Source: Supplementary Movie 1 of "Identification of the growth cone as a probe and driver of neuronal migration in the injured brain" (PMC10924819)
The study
The authors culture mouse neurons in Matrigel and film the tips of their processes by super-resolution (Airyscan) microscopy, to ask how the tip of a migrating neuron's leading process (LP) behaves and what it does in migration, in culture and in injured brain.

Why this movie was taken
It is part of the basic comparison of two cell types, without injury or inhibitor. Each clip has two panels: left, 'Axon', from differentiating neurons of embryonic cortex; right, 'LP', from migrating neurons of the neonatal ventricular-subventricular zone. In the opening clip Venus-CAAX (grey) marks cell membranes; clock in minutes, scale bars 5 µm. In the closing clip EGFP-actin (green) reports actin and tdTomato-CAAX (magenta) marks membranes; each panel has its own clock in seconds, scale bars 2 µm. Images are maximum-intensity projections; the methods give frame intervals of 30 s or 3-6 s depending on the objective. Whether other clips lie between these two is unsure.

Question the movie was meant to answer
How do shape and actin at the tip of each process change over time, and how do the two cell types compare?

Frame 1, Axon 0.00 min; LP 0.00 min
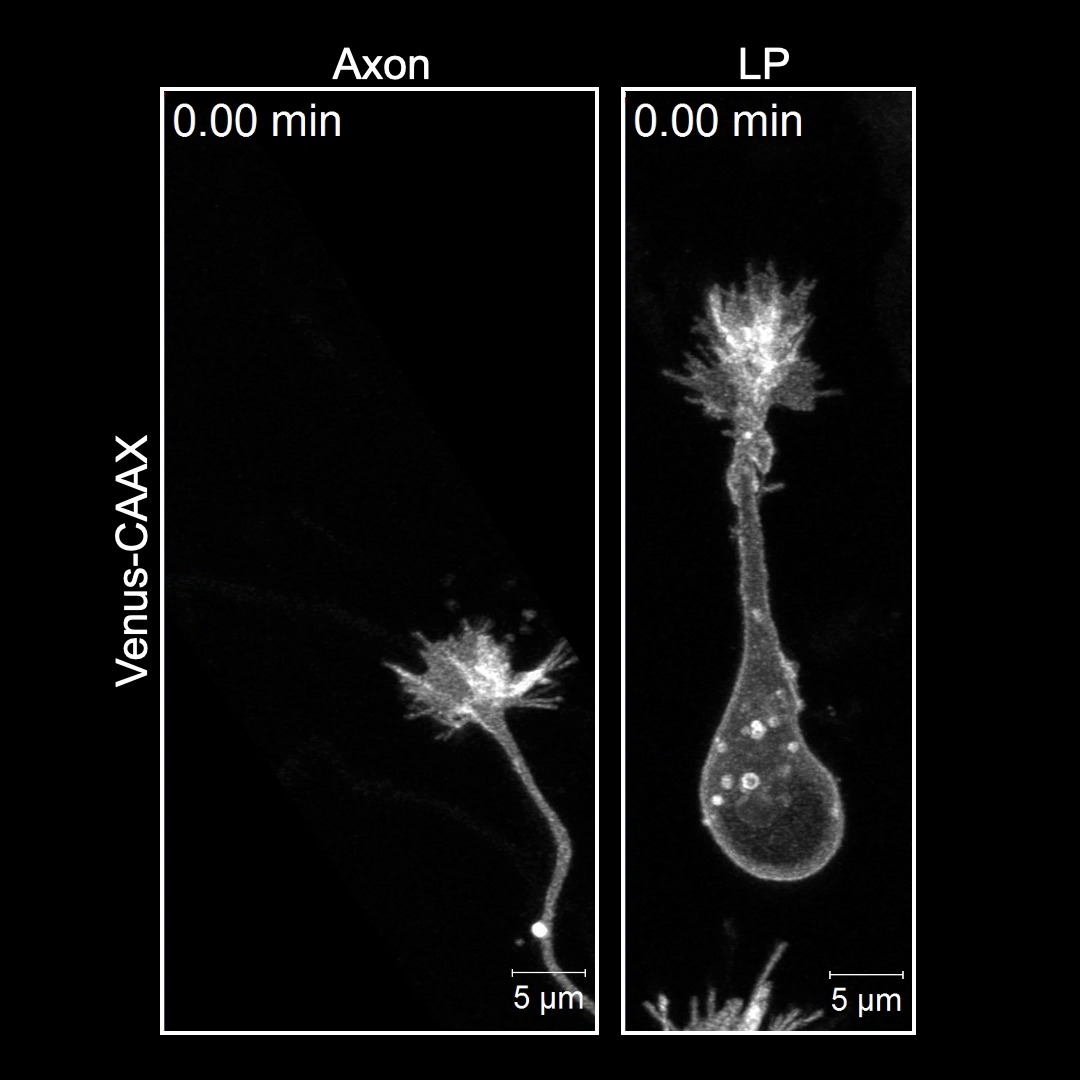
Two kinds of neuron are pushing a motile tip through Matrigel: a differentiating cortical neuron extending an axon, and a neonatal V-SVZ neuron whose leading process guides migration of the whole cell. In axonal growth cones generally, actin polymerizing against the membrane drives out sheet-like lamellipodia and finger-like filopodia, while retrograde flow, adhesion and microtubules determine whether protrusion becomes advance. A migrating neuron must also bring its soma and nucleus forward, typically in steps. The comparison asks whether the leading-process tip behaves like a growth cone; Venus-CAAX reports membrane shape here, not actin itself.

Both tips are already spread. The axon's thin shaft opens into a fan roughly 12 µm across, edged with filopodia, some gathered in a bundle on one flank. The leading process carries a similarly broad tip, with membrane sheets between its spikes, above a narrow neck with folded membrane, perhaps remnants of earlier protrusions. Its thicker shaft widens into a smooth, rounded soma, where ring-like, membrane-bound vesicles, probably endosomal, lie mostly ahead of a dim region likely occupied by the nucleus. Another cell's spiky process tip lies just behind the soma. The migrating cell is clearly polarized, but one frame cannot show whether either tip is advancing.

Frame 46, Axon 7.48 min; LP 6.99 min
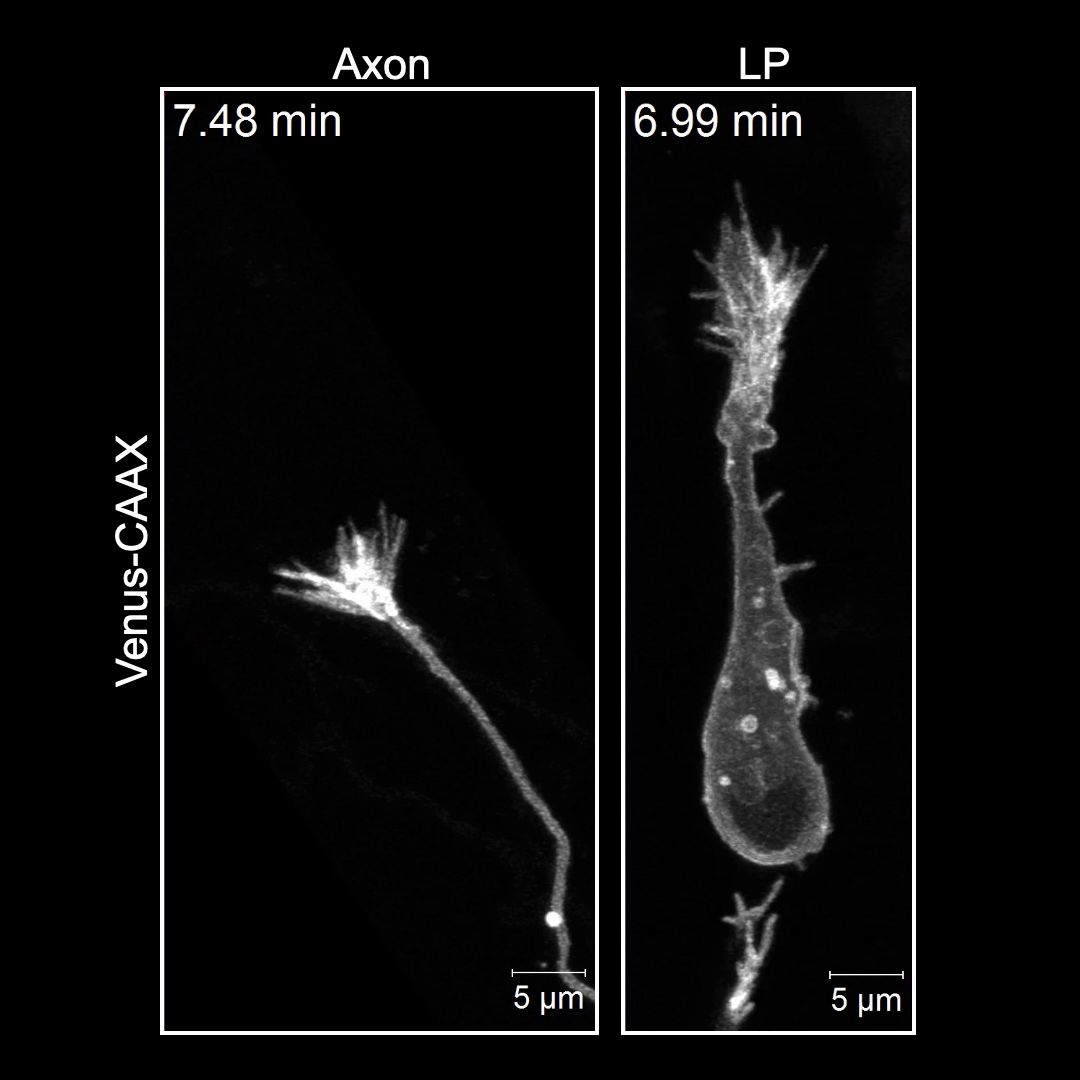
Both tips advance by repeatedly rebuilding their protrusions, with membrane sheets and filopodia replacing one another within a minute or two. The axon's growth cone moves about 9-10 µm (roughly 1.3 µm/min) and veers to one side. Its trailing flank withdraws and new straight shaft forms behind it, probably as microtubules enter and the neck narrows. By the end its broad sheet has given way to a compact, filopodia-rich cone.

The leading-process tip gains about 4-5 µm, mostly in the first two minutes, then spreads into two lobes and narrows into a spiky brush with little further gain. A side protrusion left at its neck shrinks into a rounded fold, supporting the remnant idea.

The soma follows differently: its vesicles shift 3-4 µm forward and the proximal process widens, while the rear advances only about 1 µm. The cell body therefore elongates, perhaps preparing for nuclear movement, though no nuclear jump is visible. The neighbour's tip withdraws, then extends back toward the soma.

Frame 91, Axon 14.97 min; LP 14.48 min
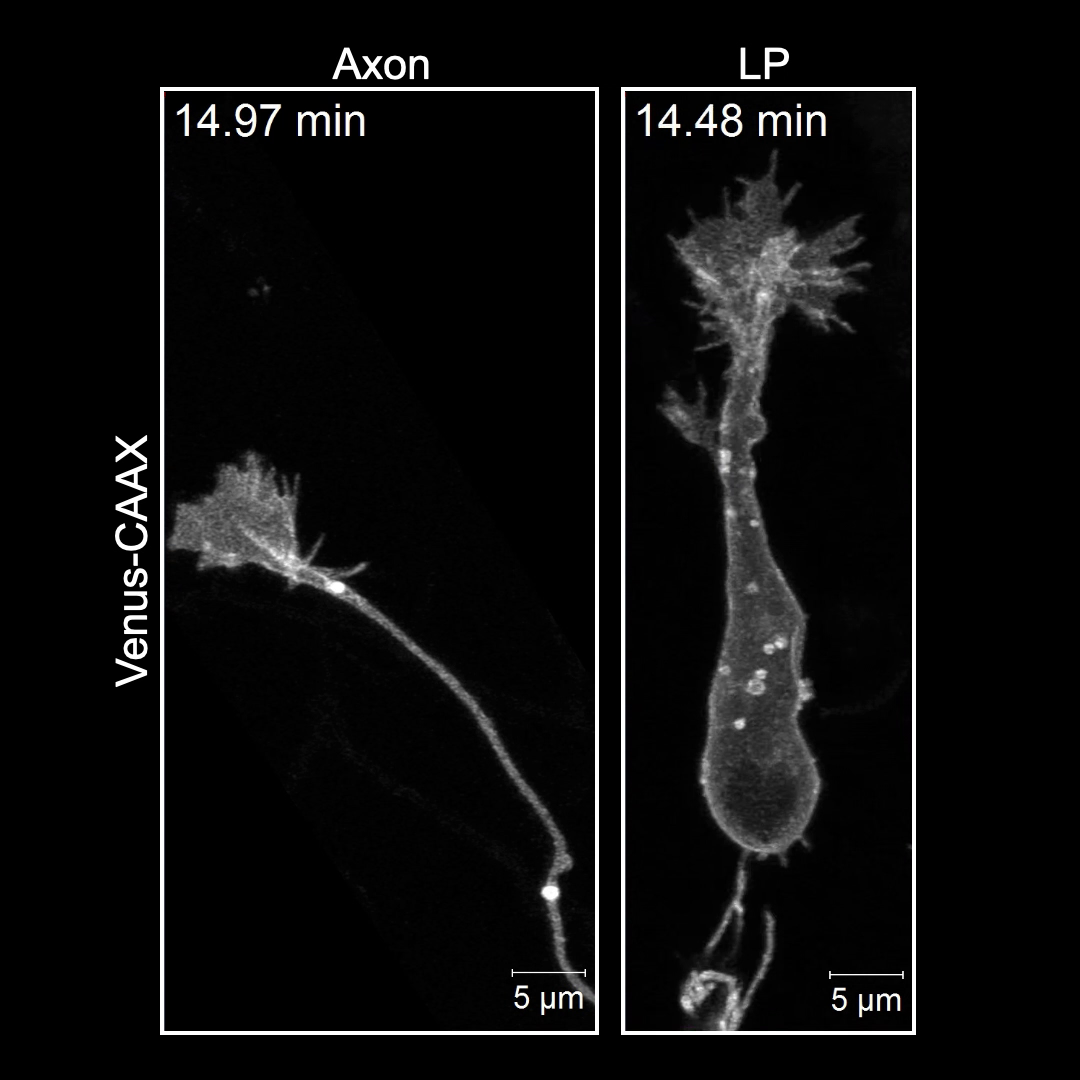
The axon's growth cone pauses and then surges. For about six minutes its filopodial bundles and membrane sheets turn over with little net advance. After about 13.5 min a broad lamellipodial sheet spreads forward, carrying the front at least 5 µm in 1.5 min. The neck narrows into new shaft, while short filopodia linger on it. Probably, new adhesions let actin polymerization outpace retrograde flow.

The leading process tests two directions. A side branch erupts from its folded neck, becomes long and spiky by 11 min, flattens into a sheet, then shrinks. Meanwhile the main tip thins and tilts, then re-expands into a wide, lobed fan, perhaps because the two sites compete for actin or membrane. The neck is therefore not just a store of remnants, as I suggested; it can launch protrusions.

The neighbour's filopodia reach the soma's rear by about 8 min, splay along it and still touch it, in projection, at 14.5 min, by then through one thin strand. Neuroblasts elsewhere migrate using one another as a substrate (PMC8583928), so this may be an attempt to climb on. During contact vesicles drift another 2-3 µm forward, but the rear gains under 1 µm, and no nuclear jump occurs.

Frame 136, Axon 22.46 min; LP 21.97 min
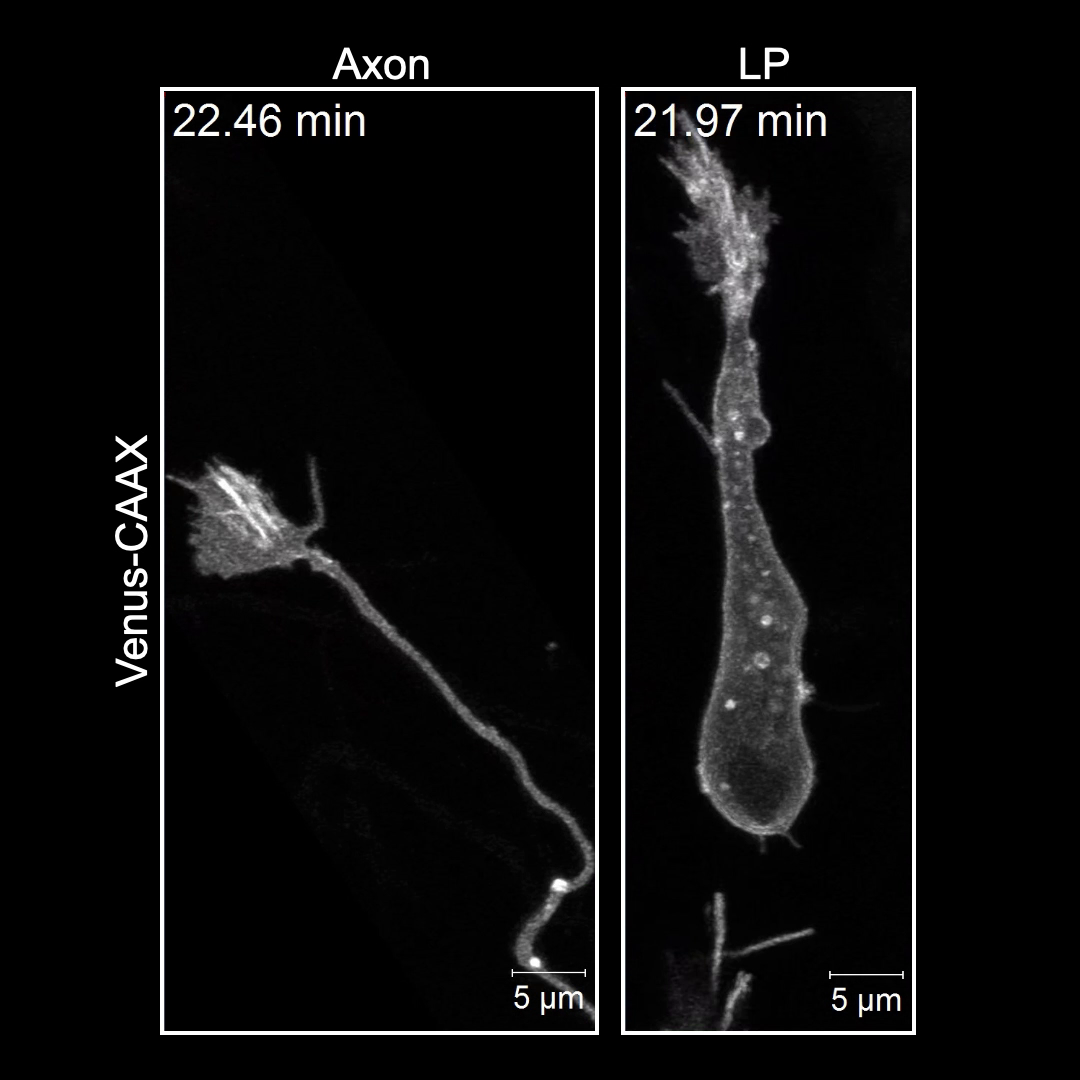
The axon's growth cone consolidates only part of its surge. Its base moves up another 1.5-2 µm by about 17 min, but the leading flank withdraws within a minute and gathers into bundles. The cone is compact by about 18 min, and a sheet spreads again by 22.5 min with almost no net gain at the front. Behind it the distal shaft first straightens, then turns wavy, while its proximal bend deepens. Shaft is probably still being lengthened or pushed forward against a stalled cone, although lost adhesion or a pullback could also cause slack.

The leading process settles on one direction. Its fan splits, then loses the lobe on one flank and narrows into a tilted tip about 3 µm farther on. The side branch spreads again at about 17 min, then dwindles to one filopodium, so the two sites do not simply alternate.

The neighbour's last filopodium lets go of the soma at about 16 min. The rear gains about 1.2 µm, nearly all between about 15.5 and 17.5 min, then pauses. Release might have freed the rear, but one coincidence cannot show it. Vesicles and the probable nucleus move about as far, so the cell body shifts as a unit, still without a nuclear jump.

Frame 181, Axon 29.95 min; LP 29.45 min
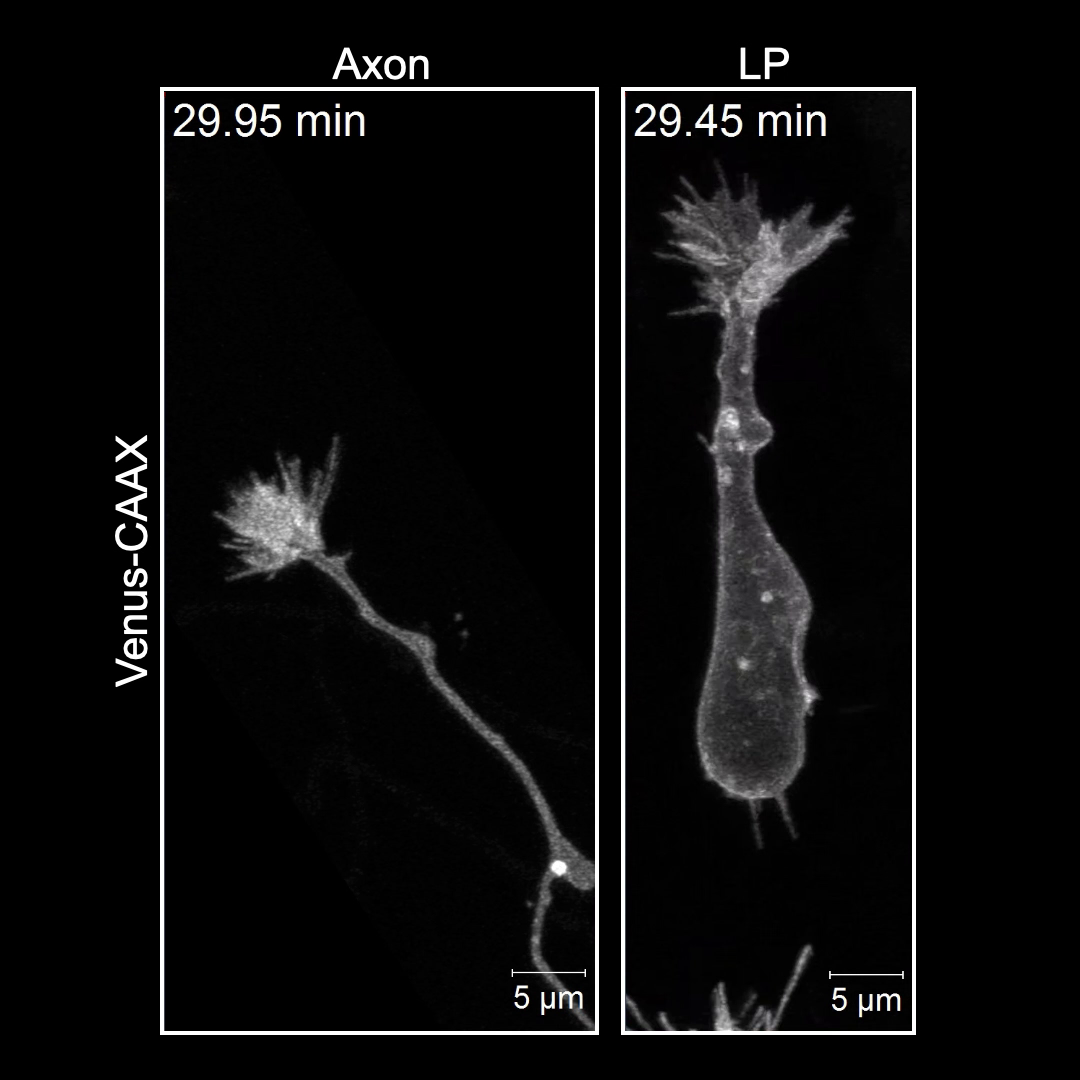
The axon's growth cone loses ground. Its broad sheet gathers into a compact, spiky cone that turns toward its other flank, with the front pulling back 2-3 µm and the neck about 1 µm. Behind it the shaft kinks and a small swelling appears. The proximal bend closes up, and from about 27 min a rounded sheet of membrane bulges from it, reaching the edge of view by 30 min; this is probably a new side protrusion. Slack is being redistributed; weakened adhesion at the tip now seems likelier than the simple pushing against a stalled cone I proposed.

The leading process had not settled on one direction. Its tilted tip becomes a brush, spreads into a sheet by about 26 min, then forms a two-lobed fan, one lobe aiming to the opposite side. Its apex retreats about 3 µm, yet the former base of the tip narrows into smooth shaft. The side branch shrinks to a stub.

The soma's rear advances about 2.5 µm, the most so far, nearly all between about 23.5 and 28 min. Its vesicles move with it and no abrupt nuclear jump occurs, so the body creeps in bursts. The trailing threads lengthen while their ends stay nearly fixed, so they are probably retraction fibres still anchored to the Matrigel.

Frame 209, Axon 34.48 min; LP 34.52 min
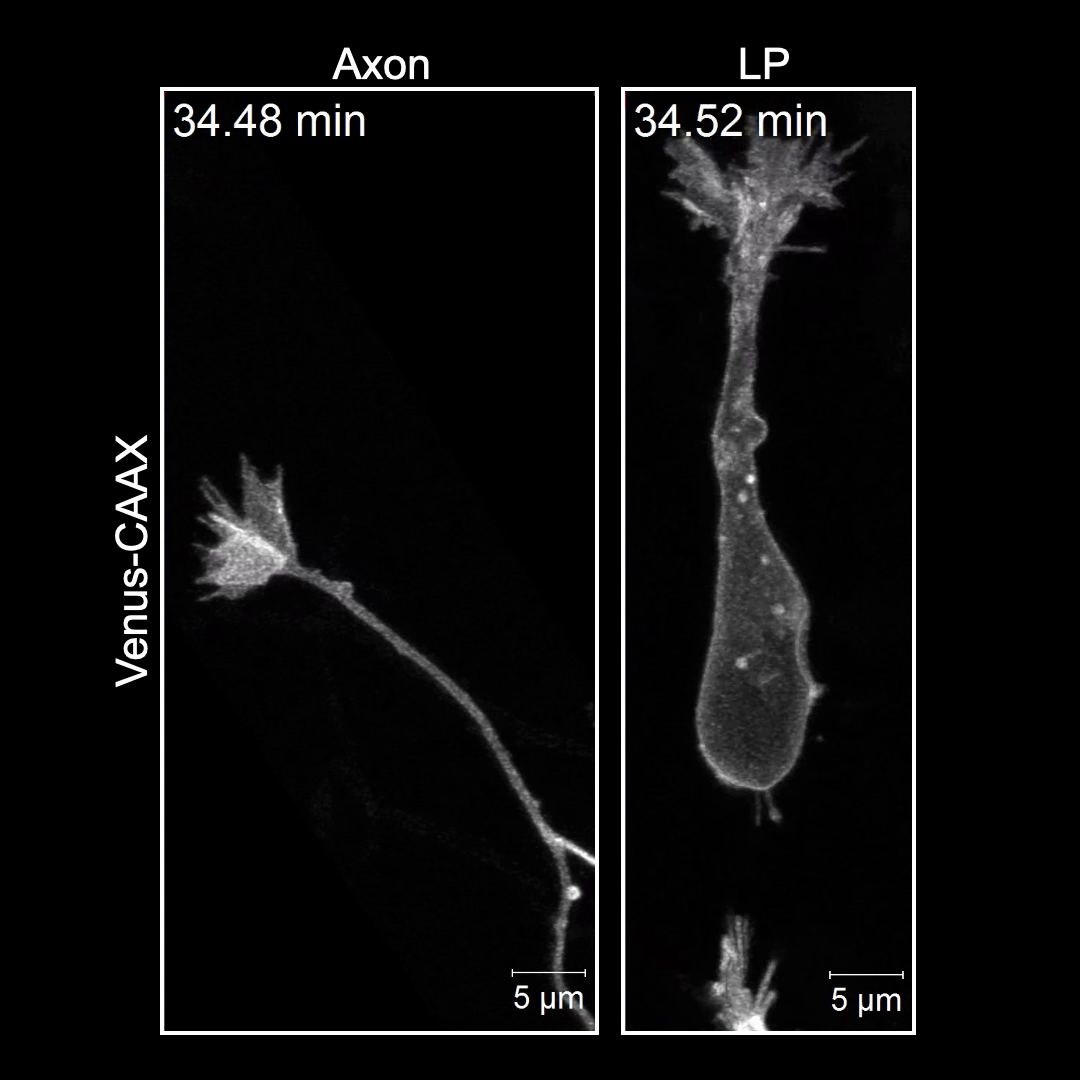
The axon regains some traction and takes up its slack. Its growth cone spreads a sheet toward its earlier heading by 32 min, then gathers it into bundles and small lobes facing the other flank. The neck advances about 2 µm, and after about 32 min the wavy, swollen shaft is pulled into a smooth arc. At the proximal bend the membrane lobe extends out of view at about 31 min and narrows to a thin, bright strand. It may be a young side branch anchored beyond the view and pulled taut, though its tip cannot be seen.

The leading process lengthens ahead of a pausing cell body. Its fan reshapes every minute, its apex recovers at least 2 µm, and its base becomes new shaft, ending as two lobes again. The side-branch stub stays put, but the bright folded membrane beside it disperses by 32 min. Small puncta then lie closer to the soma, so membrane is probably being internalized and carried rearward.

The soma's rear gains only about 0.5 µm, and its vesicles barely move. The trailing threads shorten, so their anchors may be releasing. The neighbour's tip pulls back, then extends toward the soma as a compact bundle.

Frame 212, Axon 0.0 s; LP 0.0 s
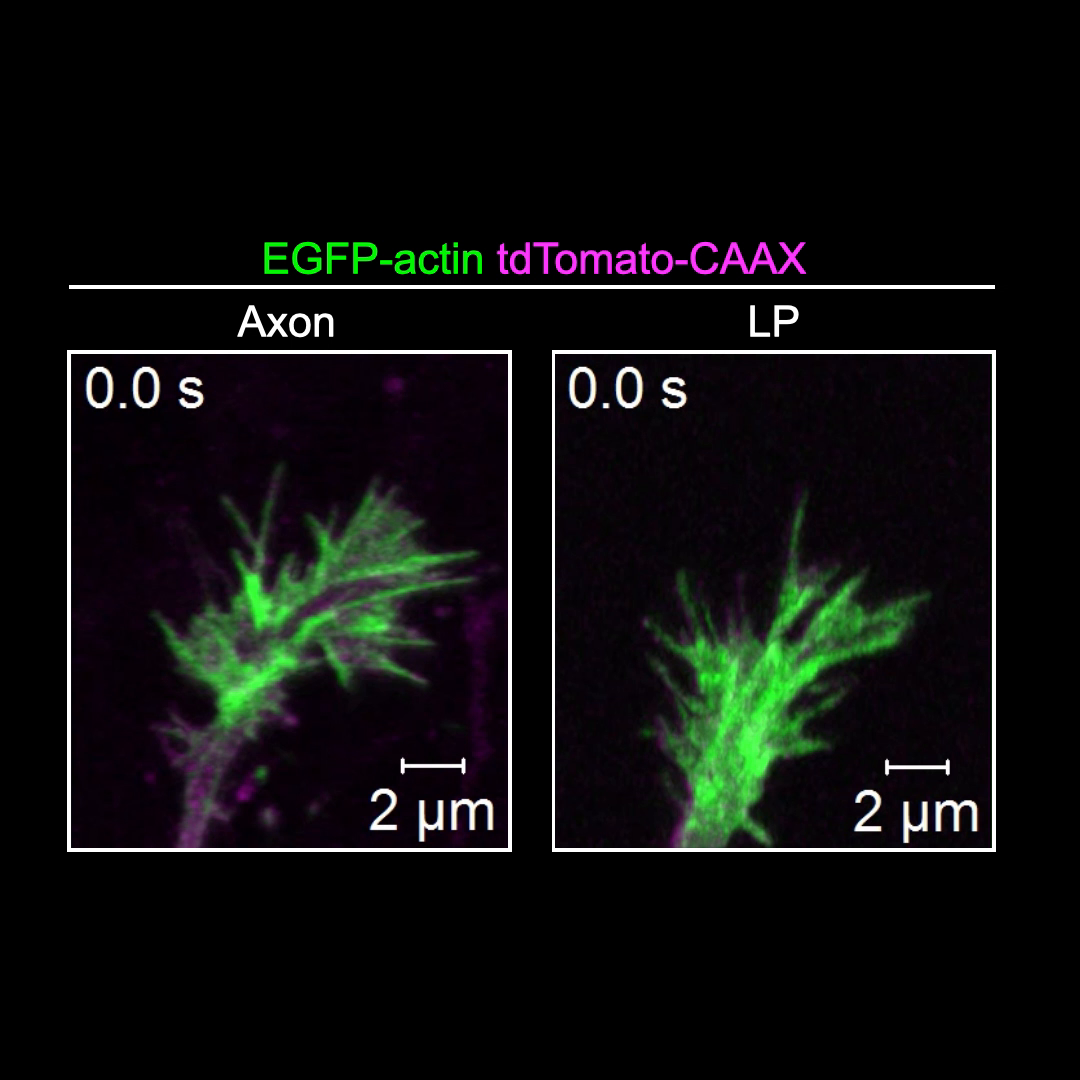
The movie now turns to two different neurons, so nothing here continues the earlier events. EGFP-actin shows what the membrane marker could not: both tips are built on actin, as the earlier notes assumed.

In the axon's growth cone, actin forms straight bundles in the filopodia, two of them running about 6 µm along the leading lobe, with a finer, probably branched meshwork in the sheets between them. Actin is dense at the cone's base but falls off sharply in the shaft, where tdTomato-CAAX dominates. A narrow actin-poor strip lies between the two long bundles, perhaps where microtubules and organelles enter.

The leading-process tip has a similar kit of filopodia and small sheets, but its actin continues as thick lengthwise bundles down to the edge of view. That could couple the tip mechanically to the process behind, although the two cells' actin levels cannot be compared, since reporter expression may differ. One frame cannot show polymerization or retrograde flow.

